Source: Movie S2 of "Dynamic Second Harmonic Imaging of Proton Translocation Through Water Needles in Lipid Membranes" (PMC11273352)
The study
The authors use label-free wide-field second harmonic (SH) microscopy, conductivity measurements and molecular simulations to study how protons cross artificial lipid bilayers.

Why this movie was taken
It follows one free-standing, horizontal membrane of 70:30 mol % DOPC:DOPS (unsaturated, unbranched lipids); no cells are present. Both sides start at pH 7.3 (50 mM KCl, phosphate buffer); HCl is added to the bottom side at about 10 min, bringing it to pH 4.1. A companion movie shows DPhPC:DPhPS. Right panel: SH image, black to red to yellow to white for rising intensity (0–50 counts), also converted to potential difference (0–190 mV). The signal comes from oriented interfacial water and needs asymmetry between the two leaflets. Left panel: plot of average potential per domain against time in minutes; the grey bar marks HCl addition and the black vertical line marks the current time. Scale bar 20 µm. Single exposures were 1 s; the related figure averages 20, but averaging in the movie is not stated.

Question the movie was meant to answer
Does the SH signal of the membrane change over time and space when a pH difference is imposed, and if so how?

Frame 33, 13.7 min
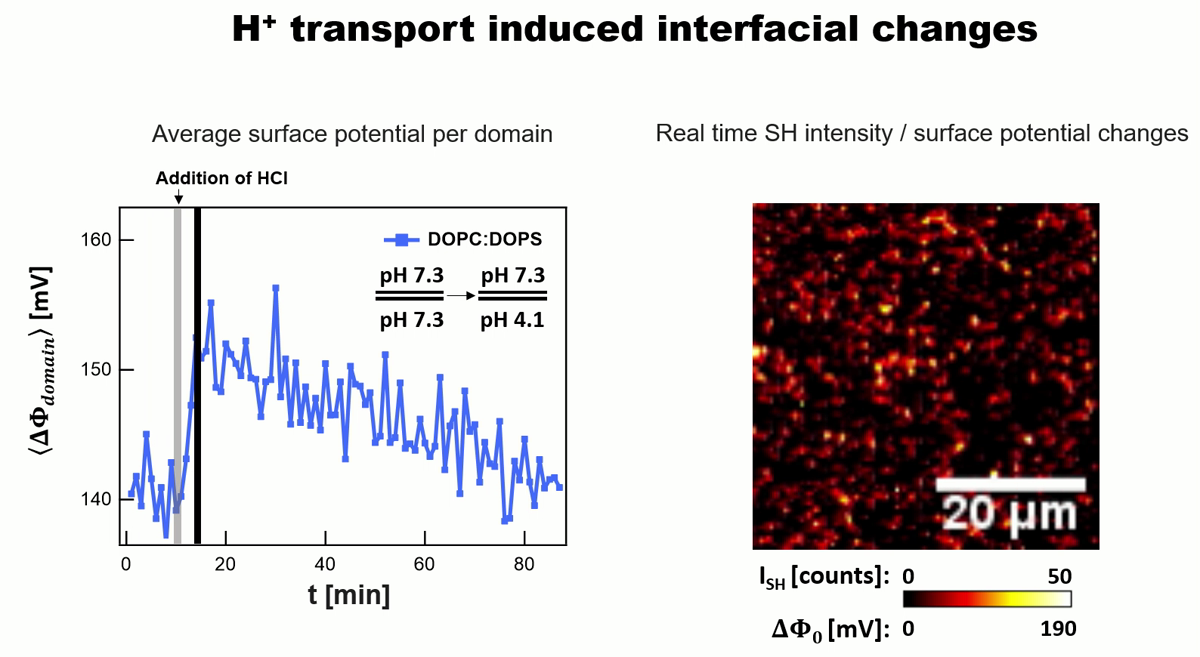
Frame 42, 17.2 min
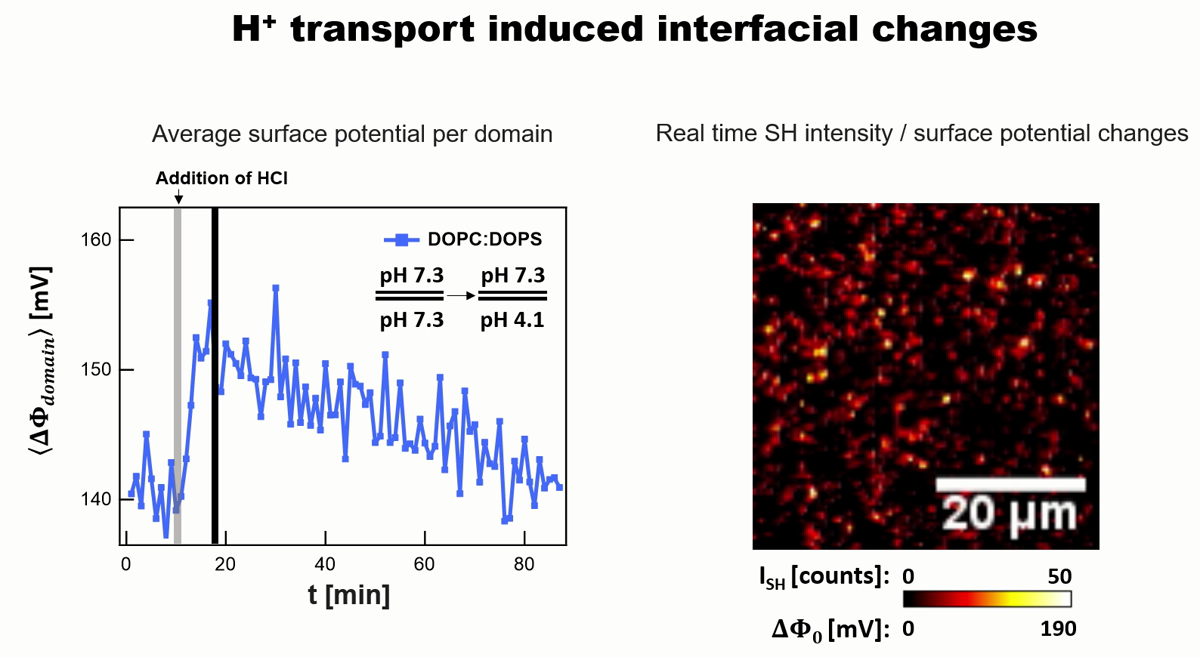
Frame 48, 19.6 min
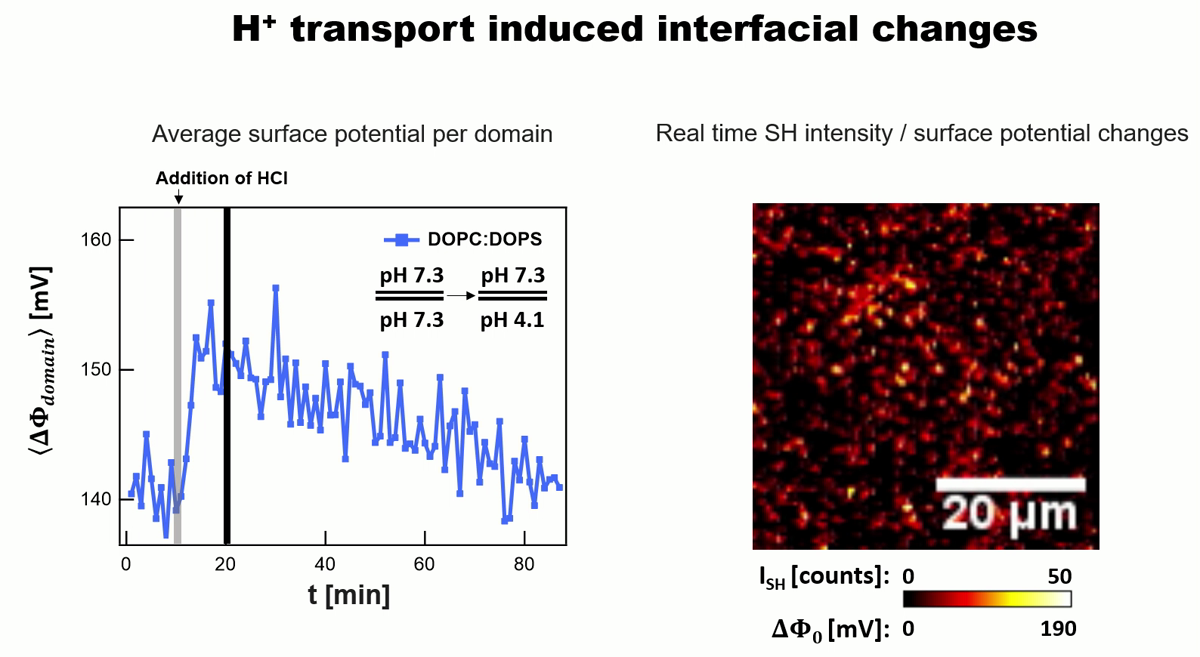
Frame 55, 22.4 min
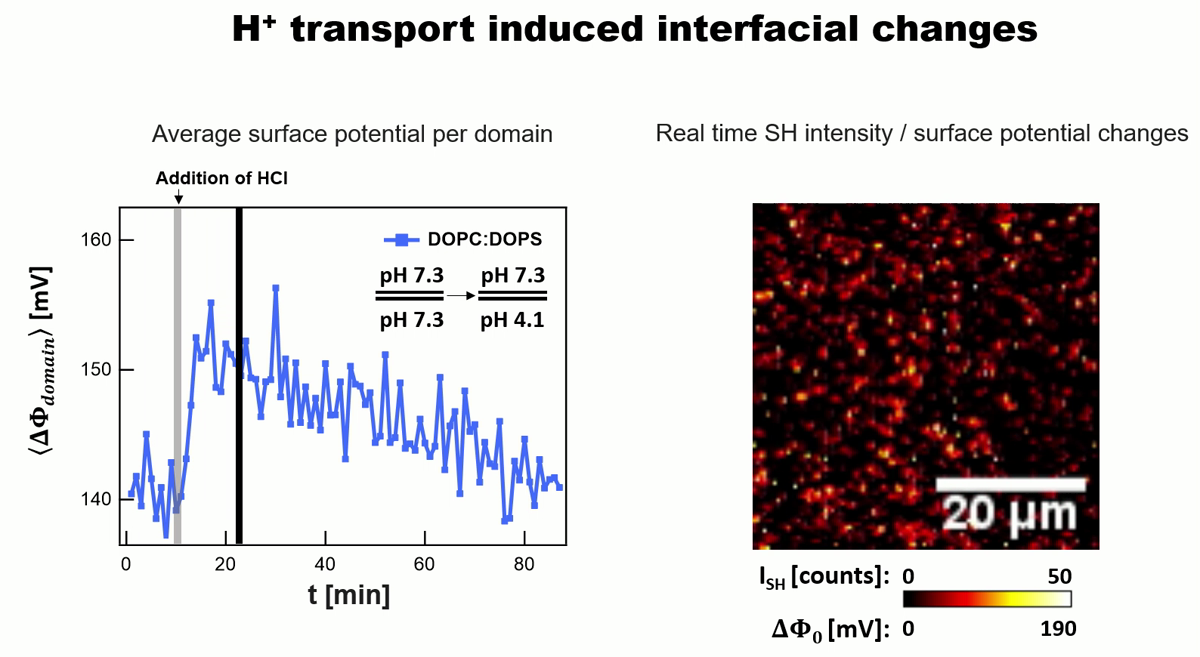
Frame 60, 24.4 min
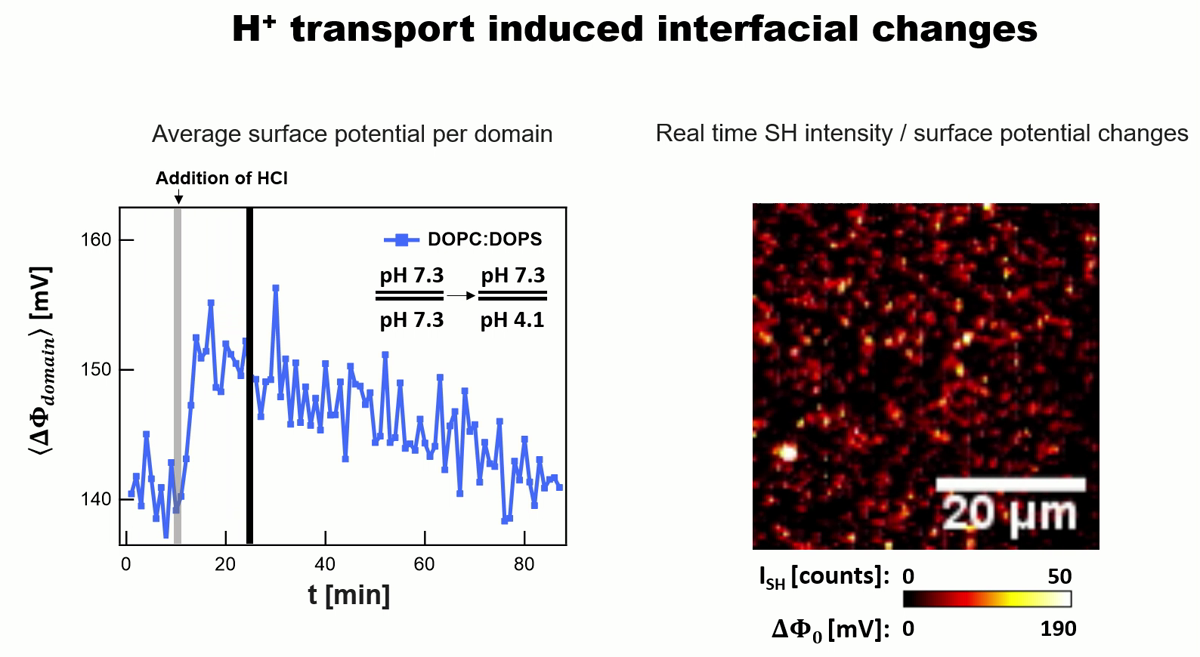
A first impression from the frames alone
The acid-induced asymmetry fades slowly and almost in a straight line, without a delayed step. Seen: the average per domain climbs from about 139-143 to 152 mV in roughly four minutes, then drifts noisily to about 141 mV over about an hour. By eye the decline is closer to steady than to a fast-then-slow exponential, and patch coverage falls with it. By the notes, the DPhPC:DPhPS companion stays near 150 mV. Established: the upper phosphate buffer at pH 7.3 should absorb crossing protons, so upper DOPS should stay charged until that buffer is locally overwhelmed; flip-flop of neutralized PS would instead relax roughly exponentially. Inference: a near-constant decline fits neither simple picture well. It could reflect a voltage- or flux-limited step, a slow return of the lower pH toward neutral, or focus drift. The contrast between lipids makes a core-dependent leak or PS flip-flop the most interesting reading.

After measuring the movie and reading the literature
Acid-induced membrane signal fades slowly over an hour
In the one unsaturated membrane filmed, the optical signal jumps within about four minutes of adding acid below and then fades for 70 minutes, too noisily to tell a straight line from a slow exponential.

Acid below this membrane makes interfacial water differ between the two leaflets, and the signal rises. The reader saw that rise fade slowly, nearly in a straight line, without a delayed step. The cause cannot be tested here: there is one membrane per lipid, no no-acid series and no laser record.

The fade is real. The digitised average rises from 140.7 to 151.4 mV and returns to 141.9 mV, falling 0.146 mV/min with no lag. The images agree: mean intensity rises by about 54% and returns, chiefly because patches become more numerous and larger, then fewer and smaller, rather than brighter. All six strips of the field fall. In the DPhPC:DPhPS companion the field as a whole does not, although two strips fall and one rises. The lipid contrast therefore stands on 1 of 1 against 0 of 1.

Is it straight? A line beats an exponential forced to end at the pre-acid level, and simulated exponentials rarely mimic that. But with a free final level any exponential slower than about 59 min fits, and in the pixels a slow exponential does as well as the line or slightly better. The authors' Figure 2C fits exactly this, 67 min; by my fit that heads for about 137 mV, below the starting state. Straightness is not established.

The field holds one caution. Four strips end 9-19% above their pre-acid level and two end 13-25% below, so the return to baseline is partly an average of over- and undershoot. The right side dims relative to the left just at acid addition. I first read this as evidence against relaxation to baseline; the check withdraws that. It depends on two strips, vanishes if their baseline is scaled by 0.8, and the companion shows a similar redistribution at 54 min with no acid event. Illumination or membrane position probably wanders in both movies. Whether this also shortens decay times along the right edge of Figure 2D is untested.

On mechanism, the reader's buffer argument survives a calculation: the reported current would raise protonated phosphate at the upper surface by about 1 uM against 10 mM. Yet flux is constant from 30 to 60 min, so a near-constant decline is not odd. PS flip-flop, a constant leak, gain drift and bath recovery all remain; the flat companion argues against the last two.

Verdict: a true observation, already plotted, fitted and interpreted in the source. What remains is a small caution about shape and baseline, testable with a no-acid DOPC:DOPS time-lapse, a laser-power record and more membranes.

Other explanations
1. Gain drift (laser power, overlap of the two beams, membrane bowing). For: all six strips fall by a similar factor and two end below their pre-acid level. Against: patch width is steady; the companion shows no net fall; real relaxation after a shift in illumination looks the same: rescaling the two right baselines by 0.8 or excluding those strips removes the evidence against return to baseline. 20-25% as main cause; not separable here.
2. Lower bath drifting back toward neutral. For: S12 states 1 mM HCl and the text 10 mM phosphate at pH 7.3; Henderson-Hasselbalch gives about pH 7.1, and pH 4.1 would need about 5.6-7.7 mM acid, so a local acid plume is conceivable. Against: the paper reports pH 4.1 and negligible pH change after 1 h; current is flat from 30 to 60 min; the companion should decay too. About 10%.
3. PS flip-flop in the unsaturated membrane. For: lipid contrast, buffer argument. Against: nothing measures PS distribution; a simple exponential is allowed only if slow (tau >= 59 min). Perhaps 15% as main route, counted inside the best explanation.
4. Delayed breakthrough after buffer exhaustion. Against: no lag in plot or pixels. <5%.
5. Artefact of the plotted average. Against: pixels and patch coverage show the same fall. <3%.

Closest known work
Nearest: PMC11273352 (source, opened): same trace, same lipid contrast, exponential fit. What is left beyond it is only the test of shape and the baseline caution.
PMC9989880 (opened, relevant passages): Ca2+ on DOPC:DOPA vesicles; second harmonic signal falls monotonically and vanishes in 1800 s, and translocation is inhibited in DPhPC:DPhPA; local exponential times 4, 13 and 9 min. Same method and same core contrast; different ion and geometry; fitted as exponential.
PMC9279353 (opened, relevant passages): proton flux into DOPC:DOPG vesicles after HCl, linear in the gradient at small changes, then held back by built-up potential. Relevant to flux limitation; does not measure surface asymmetry.
PMC9814626 and PMC9953355 (search openings only): ordered-water domains with divalent ions; proton migration on charged planar bilayers.

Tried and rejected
Delayed onset: rejected. Exponential forced to pre-acid baseline: disfavoured in mV but sensitive to the assumed level, and not clearly disfavoured in pixels. 'Each strip returns to its own pre-acid level': worse by AIC 53 and never matched in 120 simulations, but this rests wholly on 2 of 6 strips; with the four left strips alone it is preferred by 6.8, and with the right baselines multiplied by 0.8 by 2.5, so I withdraw it as evidence against relaxation. The field step at injection as a special event: weakened, since the companion has one nearly as large at 54 min. Blended frames: neighbour correlation about 0.04, same as at lag 5. Saturation: clipped pixels below 0.01% here and capping at 25 counts gives the same pattern. Gross defocus: patch width steady; slow axial drift too small to blur patches is not excluded. Discarded: crop with border pixels, digitisation pulled by legend. The colour-bar check included border pixels (r = 0.89), so is not clean; sampled interior values rise in order and threshold counts agree. Seven searches found no paper on the decay shape.

